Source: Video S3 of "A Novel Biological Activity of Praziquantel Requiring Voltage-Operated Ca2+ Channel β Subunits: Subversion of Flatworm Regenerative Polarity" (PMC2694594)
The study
The authors work with the free-living planarian flatworm Dugesia japonica (asexual GI strain). They study how the antischistosomal drug praziquantel acts, and use in vivo RNAi, by feeding worms bacteria that express dsRNA, to test the role of voltage-operated calcium channel subunits. They cloned two β subunits, Cavβ1 and Cavβ2.

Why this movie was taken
It is part of the description of whole worms after knockdown of a single β subunit, here Cavβ1, at a late time, 1 week after the feeding cycles ended. Another movie shows an earlier time, 3 days after feeding. No drug is mentioned for this movie. Several live worms are seen in one colour view on a dark background, probably through a stereomicroscope; there is no fluorescent marker, and colour is the worms' own appearance. The paired dark spots are eyespots. The caption gives 100 frames at 90 ms per frame, but this file has 50, so the interval between its frames is unsure. No clock or scale bar is seen.

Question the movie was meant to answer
What posture do the worms have at this stage after Cavβ1 RNAi, and how, if at all, do they move?

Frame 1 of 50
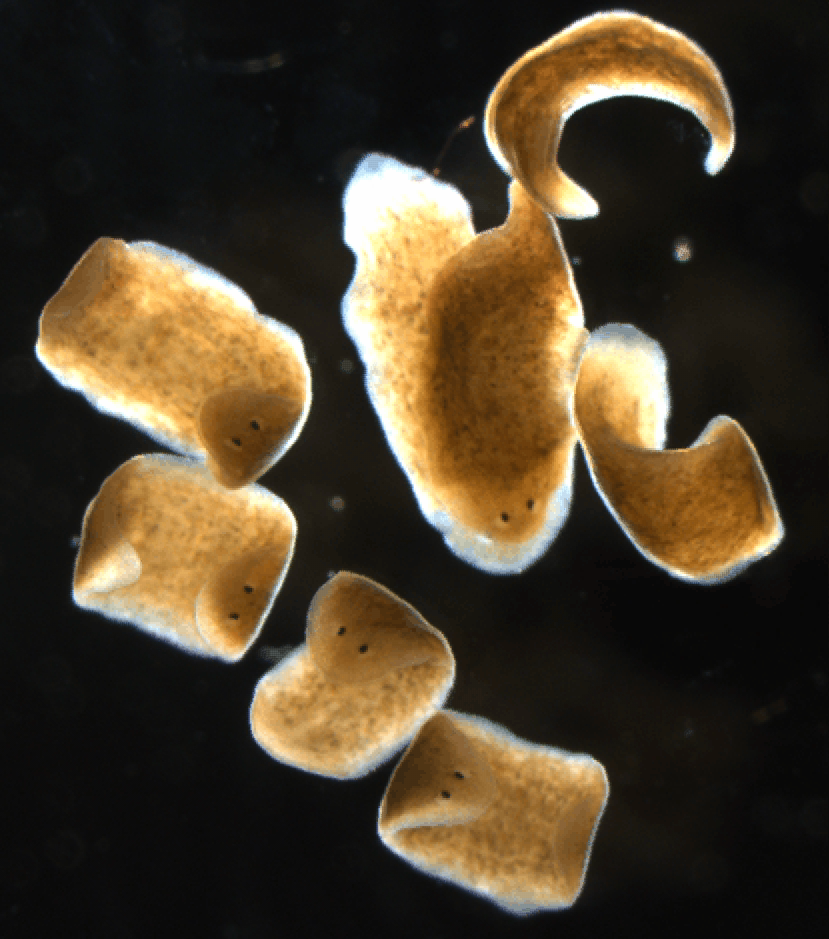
These are intact *Dugesia japonica*, flatworms with no skeleton, whose posture is set by layered body-wall muscle (circular, diagonal and longitudinal fibres plus dorsoventral strands) under control of the brain and ventral nerve cords. A healthy planarian normally lies flat and extended and glides on its ventral cilia, using muscle mainly to steer, turn and contract. In excitable cells generally, voltage-operated calcium channels let in the calcium that drives contraction and transmitter release, and β subunits tune the gating and surface delivery of the pore-forming subunit. Knocking down Cavβ1 therefore asks what muscle tone and movement become when that control is altered.

One week after feeding, the worms, roughly seven, are mostly far from the flat gliding form. Four have folded the head back over the trunk, so that a dark, eyespot-bearing flap lies on a paler surface, and some have tucked in the tail too. The pale surface is probably the ventral side, which would mean these worms lie on their backs, curled ventrally. Another worm, on its edge, holds a deep C, and its neighbour is twisted. The large central form, eyespots facing up, is the most extended, but its layered outline is ambiguous. Such folding suggests unbalanced contraction, stronger on one face, but muscle and nerve origins cannot be separated here. Whether the posture is fixed or moving needs later frames.

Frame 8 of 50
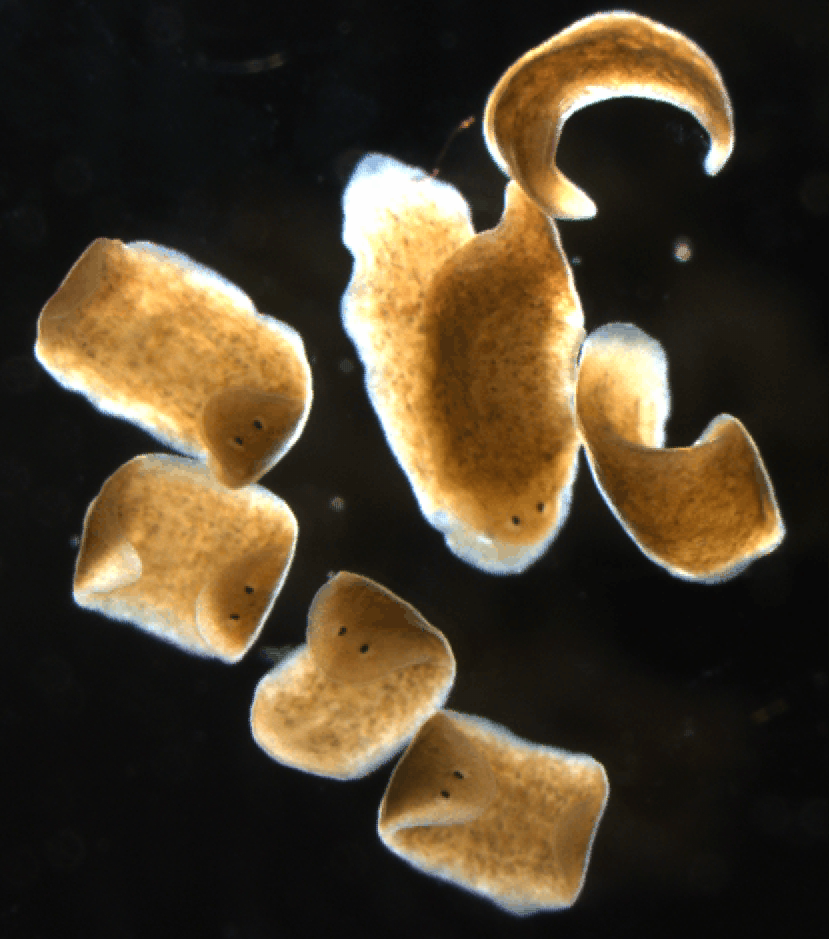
The worms are holding their folds rather than passing through them. Six keep essentially the same head fold, tail tuck, C or twist over this short interval, and none glides away or turns flat. This fits sustained, tonic muscle contraction more than a wave of bending. If the folded worms are indeed on their backs, their ventral cilia face away from the dish and could not propel them, so the lack of gliding need not mean the cilia have failed.

The muscle is not wholly locked. In the large central worm the head slides slowly and steadily toward the twisted neighbour, the eyespots shifting by about 0.4 of their own spacing, while its rear trunk and narrow tail end slip about 0.2 of that spacing the other way. The body therefore swings slightly as a whole, beyond a movement of the head alone. The left-hand worm's head moves slightly too. Some nerve-driven or spontaneous contraction therefore probably persists after Cavβ1 knockdown, but it adjusts the posture without undoing it. The central worm's outline is ambiguous: it may be one deeply folded animal or one lying over another.

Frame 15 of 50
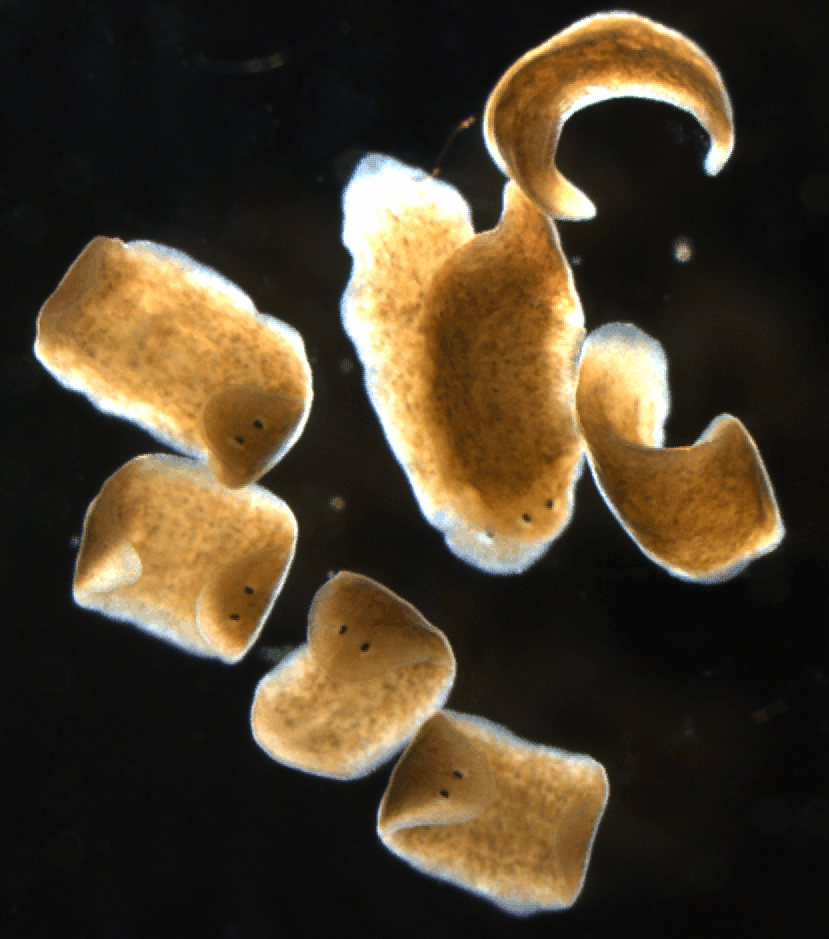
The central worm keeps moving its head the same way as before, sideways, with no reversal. Its eyespots travel as a pair a little over a third of their spacing, at much the same slow pace, and the head slips across the pale rim beneath it, uncovering more of that rim, while the trunk outline stays put. A drift this gradual, in one direction, looks more like a slow shift in tone between the head's two sides than a twitch or a rhythmic bend. It probably reflects contraction of longitudinal or diagonal fibres near the head, though passive yielding of a bent body could contribute. Because the rim stays still as the head crosses it, the two are separate layers, but they could still belong to one folded worm or two worms.

The other worms keep their folds, C and twist, with head shifts too small to trust. After Cavβ1 knockdown, then, the contracted posture persists, with only local, slow movement on top of it.

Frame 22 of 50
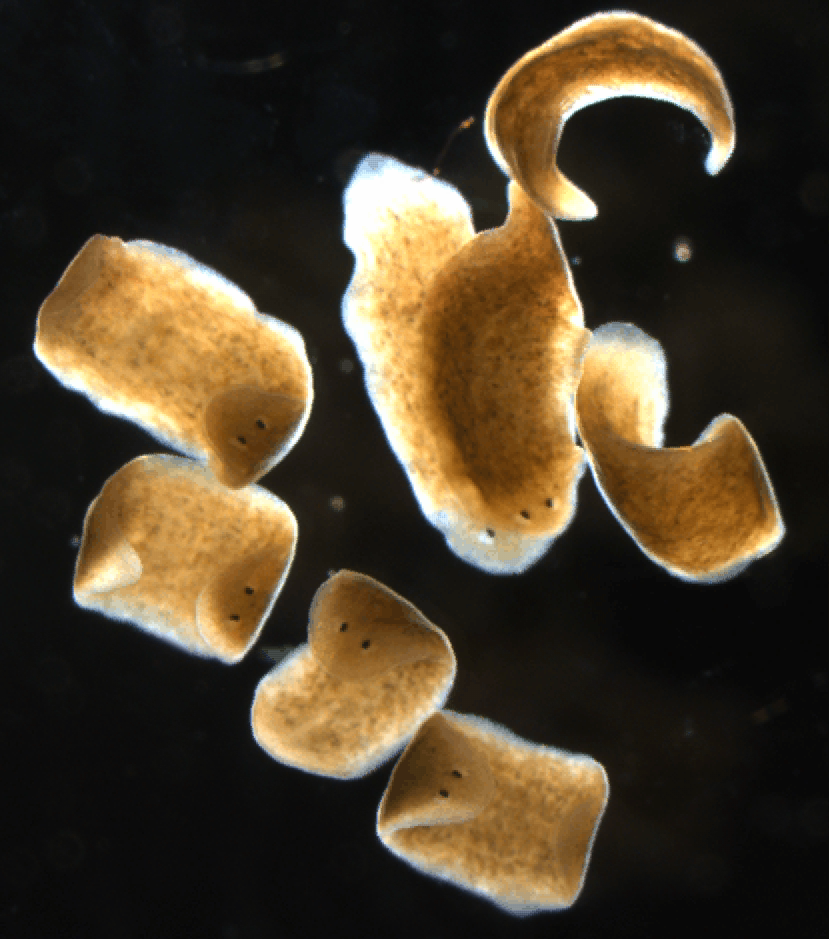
The upper central worm stops sliding its head and bends its trunk instead. Its eyespots move by less than a tenth of their spacing, but the rear trunk and tail end shift toward the twisted neighbour by about 0.3 of that spacing, while the trunk just behind the head shifts about as far the other way. The margin behind the head hollows, and a small flap bulges onto the neighbour's pale end. Fibres along that hollowing margin probably shorten, although pivoting against the neighbour could contribute. The rear had earlier slipped away from the neighbour, so its movement has reversed.

The pale tissue beneath hardly moves while the dark trunk slides over it, so the two are separate layers. On its rim, a third dark spot now stands out inside what was only a small pale patch. Planarian eyes pair a dark pigment cup with an unpigmented patch, so this is probably an eye of a second animal uncovered beside the upper head's edge or turning into view. The layers also end in separate tail-like tips. Together these favour two overlapping worms over one folded worm, making about eight in all, and these two look more extended than the rest.

The left worm's folded head shifts very slightly, as does the head of the heart-shaped folded worm. The other folds, C and twist persist, again showing sustained contraction with little net movement.

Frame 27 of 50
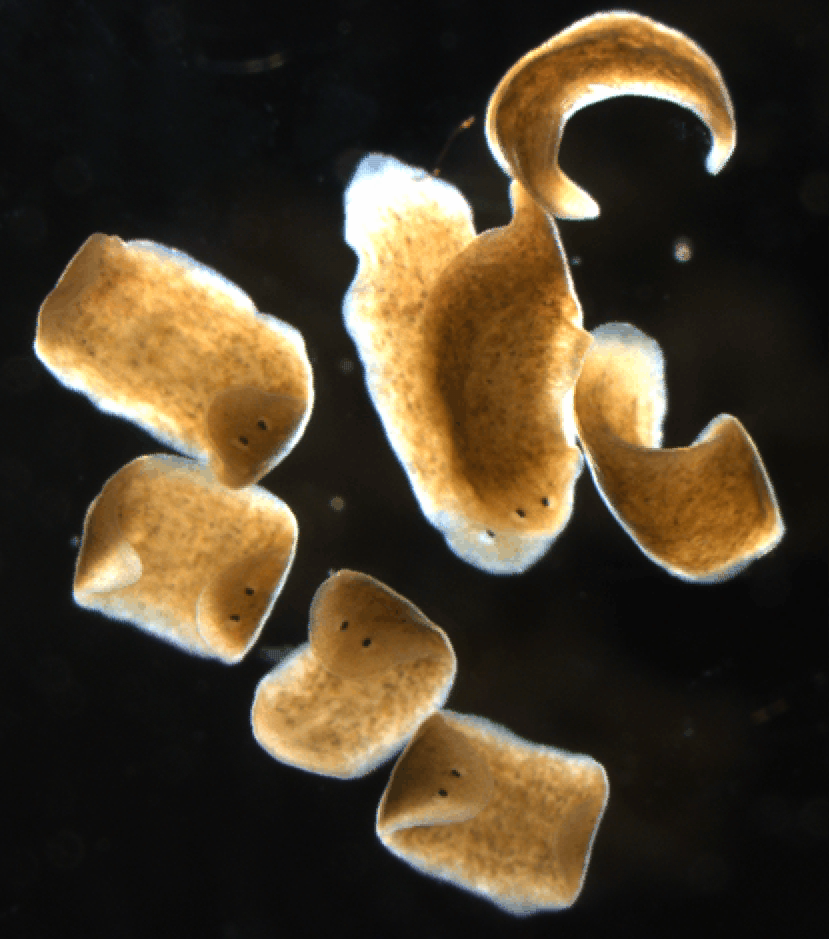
The upper central worm deepens the bend it began before. Its rear trunk shifts a further quarter of its eye spacing toward the twisted neighbour, while the trunk behind the head moves about 0.3 of that spacing the other way and is drawn slightly tailward. The hollow in the margin between them deepens beside a small flap, which now lies over the neighbour's pale end. This probably reflects continued shortening of body-wall fibres along the hollow side, although contact with the neighbour could also buckle a thin margin. At the same time its paired eyespots drift back by roughly a sixth of their spacing, against the original sideways slide, so the head is now carried with the front trunk.

The third spot stays in place on the rim below while the trunk above it moves, which fits an eye on the lower layer, but the reading as a second worm's eye remains tentative.

The left worm's folded head creeps only marginally, and the other folds, C and twist hold. Muscle activity after Cavβ1 knockdown thus includes a slow bend of one whole trunk, but it neither unfolds the contracted worms nor moves any of them along.

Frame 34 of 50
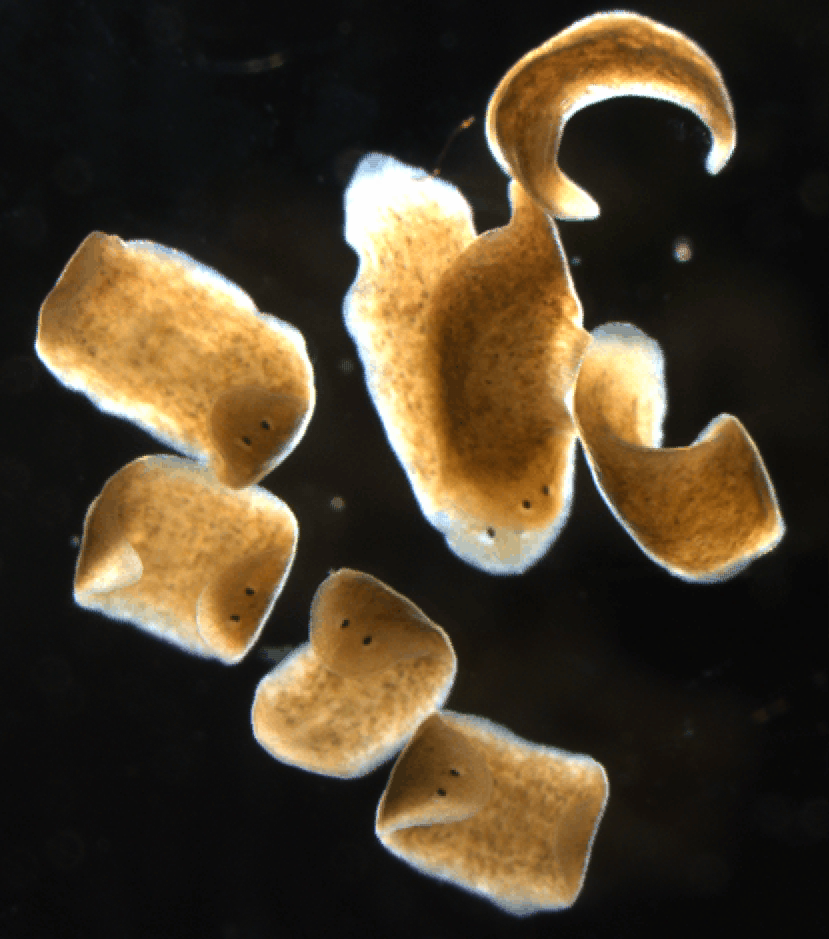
The upper central worm reverses its bend and draws its head back. The trunk behind the head swings back toward the twisted neighbour by roughly 0.25 to 0.35 of its eye spacing, while the rear trunk holds its new place. The hollow in the margin fills, and the small notch near the head smooths out while the flap farther back remains. Fibres that had shortened on the hollow side are probably relaxing, or those opposite are shortening.

Its eyespots retreat from the pale rim by roughly 0.4 of their spacing, gradually and mostly in the later part of the interval. The pair also tilts and looks closer together, as if the head is lifting or rolling as well as shortening. Longitudinal fibres probably contract unequally on the two sides, although a change in contact with the twisted neighbour could contribute. Weak muscle activity thus still shifts direction after Cavβ1 knockdown.

The third spot stays put as the eyespots retreat, so it belongs to the underlying layer. This strengthens, without proving, the reading of a second worm's eye.

The left worm's folded head creeps about an eighth of its eye spacing, and the other worms keep their contracted postures. None unfolds or glides.

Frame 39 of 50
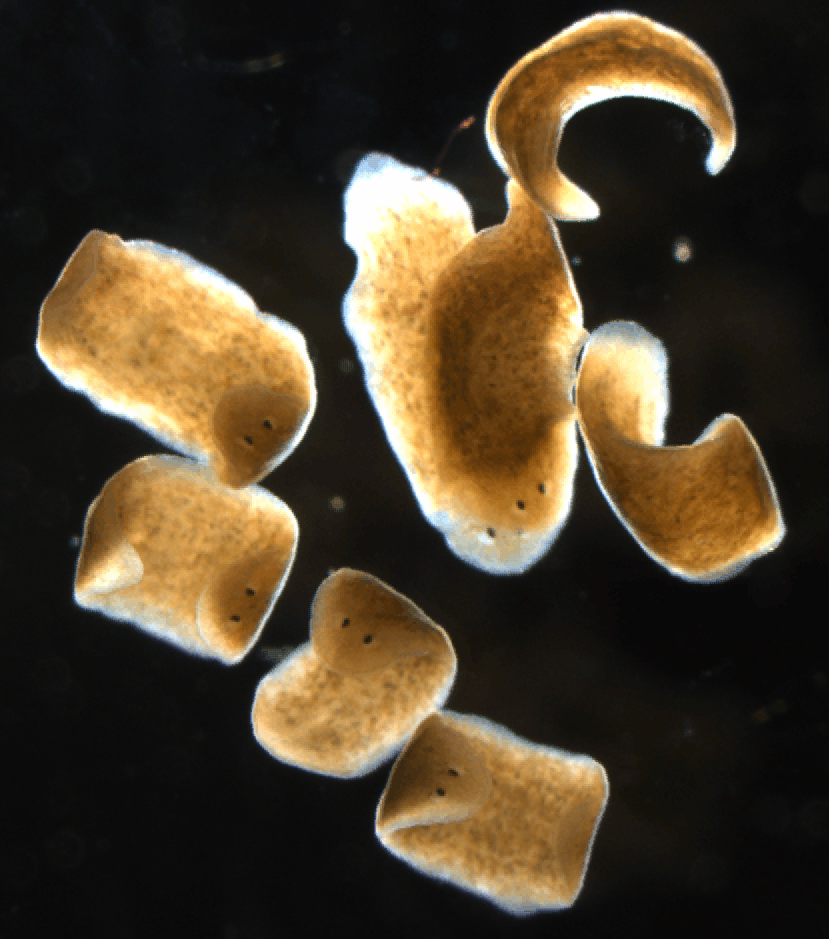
The upper central worm is straightening, and part of its margin comes away from the twisted neighbour. The trunk behind its head swings on toward the neighbour by about 0.35 of its eye spacing, while the rear trunk shifts about half as far away. A narrow gap opens, mainly late in the interval, where its small flap had pressed against the neighbour's pale end. The flap is probably carried off as the trunk behind it moves, although local fibres may also pull it inward. The neighbour's end also shifts very slightly away, so both worms may contribute. Some contact remains on either side of the gap, so release of a mechanical constraint is also possible.

The same worm's head no longer retreats from the rim but moves sideways, away from the neighbour, by about a fifth of its eye spacing. Its eyespots also separate slightly, as if the head is flattening or untwisting. The third spot again stays still, as expected for an eye on the layer below.

The left worm's folded head barely creeps, and the other worms keep their folds and C. Cavβ1-knockdown worms thus still make slow adjustments without releasing their overall contracted posture.

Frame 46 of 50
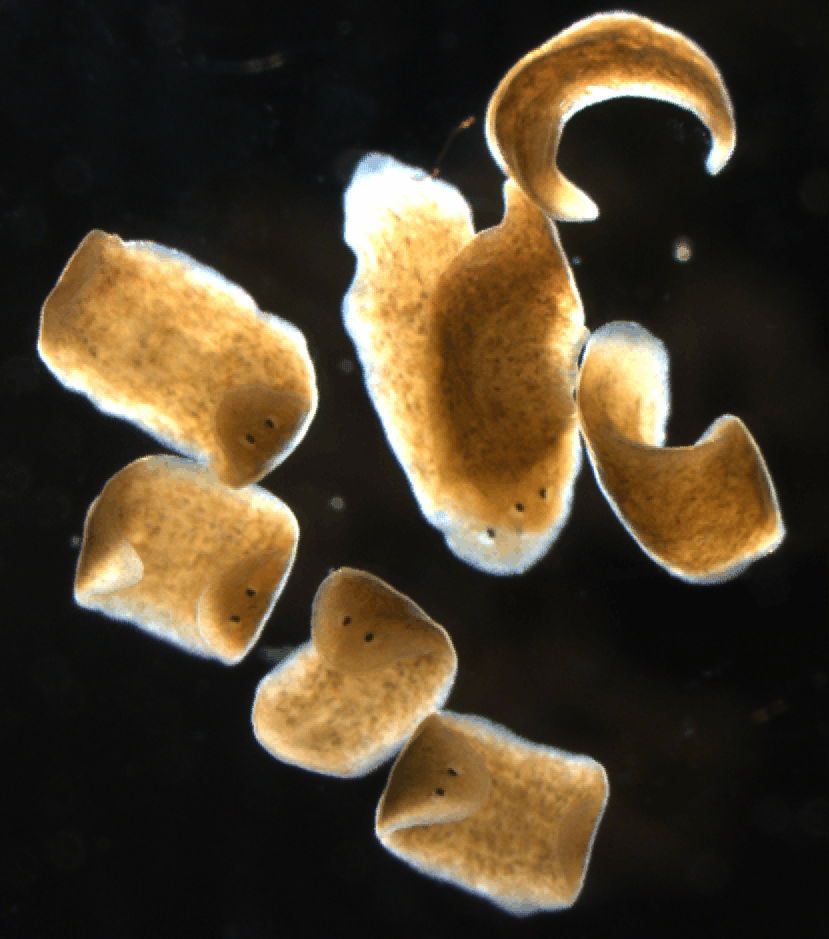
The worms mostly hold their contracted postures over this interval, and the upper central worm's movement is slowing and partly undoing itself. The trunk behind its head still moves toward the neighbour and headward, by roughly 0.15 of its eye spacing each way, while its rear trunk is almost still. Its eyespots edge back toward the pale rim by a little over a tenth of their spacing and spread very slightly more. The head is probably easing forward after its earlier retreat.

The gap beside its flap first widens, until about frame 42, and then narrows again to less than half of its largest size, with contact remaining on either side. The separation was therefore a passing change in muscle tone or contact, with no new resting state reached here. The third spot again stays still on the underlying layer.

The left worm's folded head creeps by about a tenth of its eye spacing. The other folds, C and twist persist. Movement after Cavβ1 knockdown is thus weak and slowly changing, with no unfolding or gliding, though this short clip cannot show whether the worms ever relax.

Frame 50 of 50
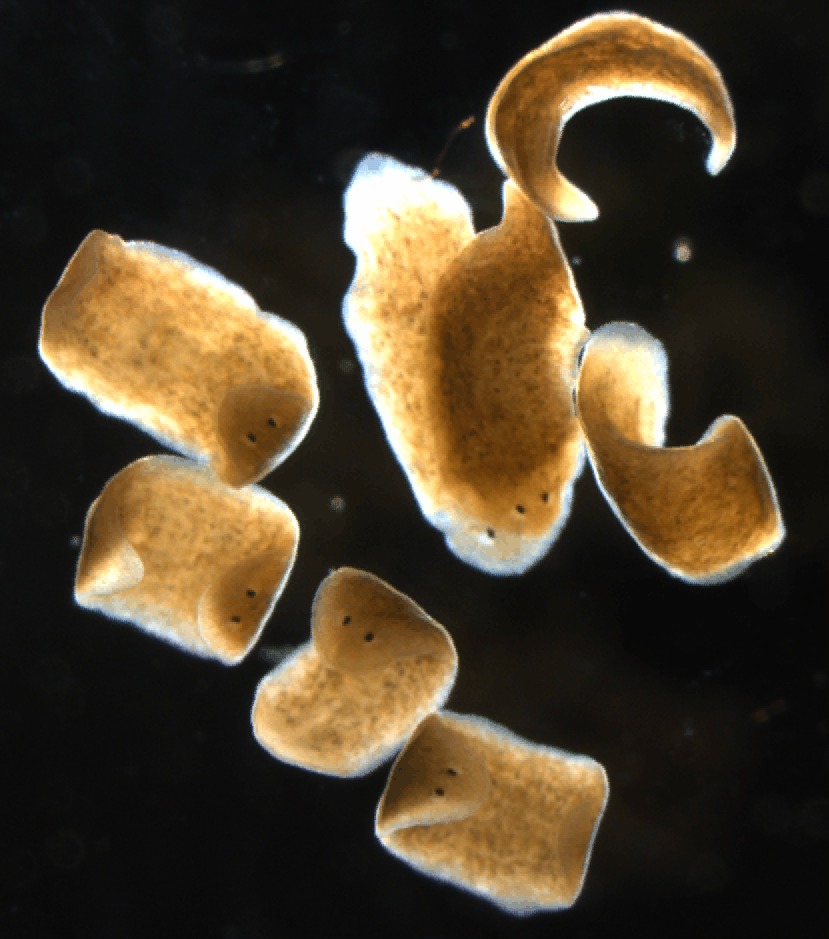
The worms end the clip much as they began it, held in ventral-type folds, a C and a twist, with muscle activity too weak to undo them. The upper central worm's eyespots ease toward the rim by about an eighth of their spacing, continuing the slight relaxation noted before, and the gap beside its flap closes to a sliver. The left worm's folded head creeps by about a tenth of its spacing, and the third spot does not move.

Cavβ1-knockdown worms are thus contracted but not paralysed. The folds last the whole clip, though at the stated frame interval that is only seconds. Why contraction should follow loss of a channel subunit is a guess. In schistosomes, a conventional β subunit increases current through a co-expressed human pore subunit, while a second, variant β has unusual properties [PMC2311325]. Loss of a β that boosts current could weaken nerve output that normally relaxes muscle; loss of one that restrains current could raise calcium entry in muscle itself. Without calcium measurements, this movie cannot choose between them.

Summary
Planarian posture reflects the balance of body-wall muscle layers under nervous control. One week after Cavβ1 RNAi, most worms hold unusual postures in frame 1. Four have folded their heads over a pale, probably ventral, trunk, some with tucked tails; another makes a C and another is twisted. The central outline is probably two overlapping, more extended worms. The folds, C and twist persist to frame 50, about 4.4 s later at 90 ms per frame, or nearly 9 s if alternate frames were dropped.

The upper central worm moves most. Its head slides sideways by about three quarters of its eye spacing by frame 15 (1.3 s or 2.5 s). Between frames 15 and 27 (to 2.3 s or 4.7 s) its trunk bends, the rear shifting about half an eye spacing toward the twisted neighbour and the front about as far away. From frame 27 to 39 (3.4 s or 6.8 s) the front swings back, the head retreats, and a gap opens beside the neighbour. The gap is widest near frame 42, then narrows to a sliver as the head eases partly forward. Some folded heads creep slowly throughout. Sustained muscle tone with weak, slow contraction probably explains this.

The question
Most worms are folded, apparently toward the ventral side, at head and sometimes tail; others hold a C or a twist. They stay in place but are not paralysed: heads creep and one worm slowly bends and unbends its trunk, while no worm glides, rights itself or unfolds. The movie answers clearly for posture (frames 1 and 50) and for movement within the clip (frames 1, 15, 27, 39 and 50). It answers only partly for duration, because it spans seconds. The ventral assignment is inferred from the eye-bearing flap on paler tissue. Two companion clips help. A worm at the same stage after Cavβ2 RNAi lies flat and glides about two thirds of its length in 30 frames, so RNAi feeding alone does not produce these postures. A worm three days after Cavβ1 feeding twists and coils vigorously, so the late state looks stiller than the early one. Each shows a single worm, and without calcium measurements the route from Cavβ1 loss to posture stays open.

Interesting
1. In several folded worms the ends curl while the mid-trunk stays flat, giving near-rectangular outlines. Muscle or its innervation may depend on Cavβ1 unequally along the body. The shape is clear, the cause speculative. Side-view imaging with regional Cavβ1 in situ hybridisation and muscle staining could test it.

2. Small head shifts add up: between frames 1 and 50 the left worm's eyespots travel about 0.7 of their spacing, and two other folded heads about 0.3 to 0.5, without obvious reversal. Contraction may still be building or relaxing. I am fairly sure of the creep but not its cause; some of the left worm's trunk shifts too. Long tracking against control-RNAi worms would help.

3. The central worms look less folded than the others, and the upper one bends its trunk one way and then back, so at least some muscle can still reverse its action. Knockdown may vary between animals, or contact may hold them open. The bend is clear, but its meaning is not. That these are two worms is likely, since the upper layer slides over a nearly still lower one that carries a third eye-like spot. Isolating worms, scoring posture and measuring Cavβ1 mRNA individually would separate these.

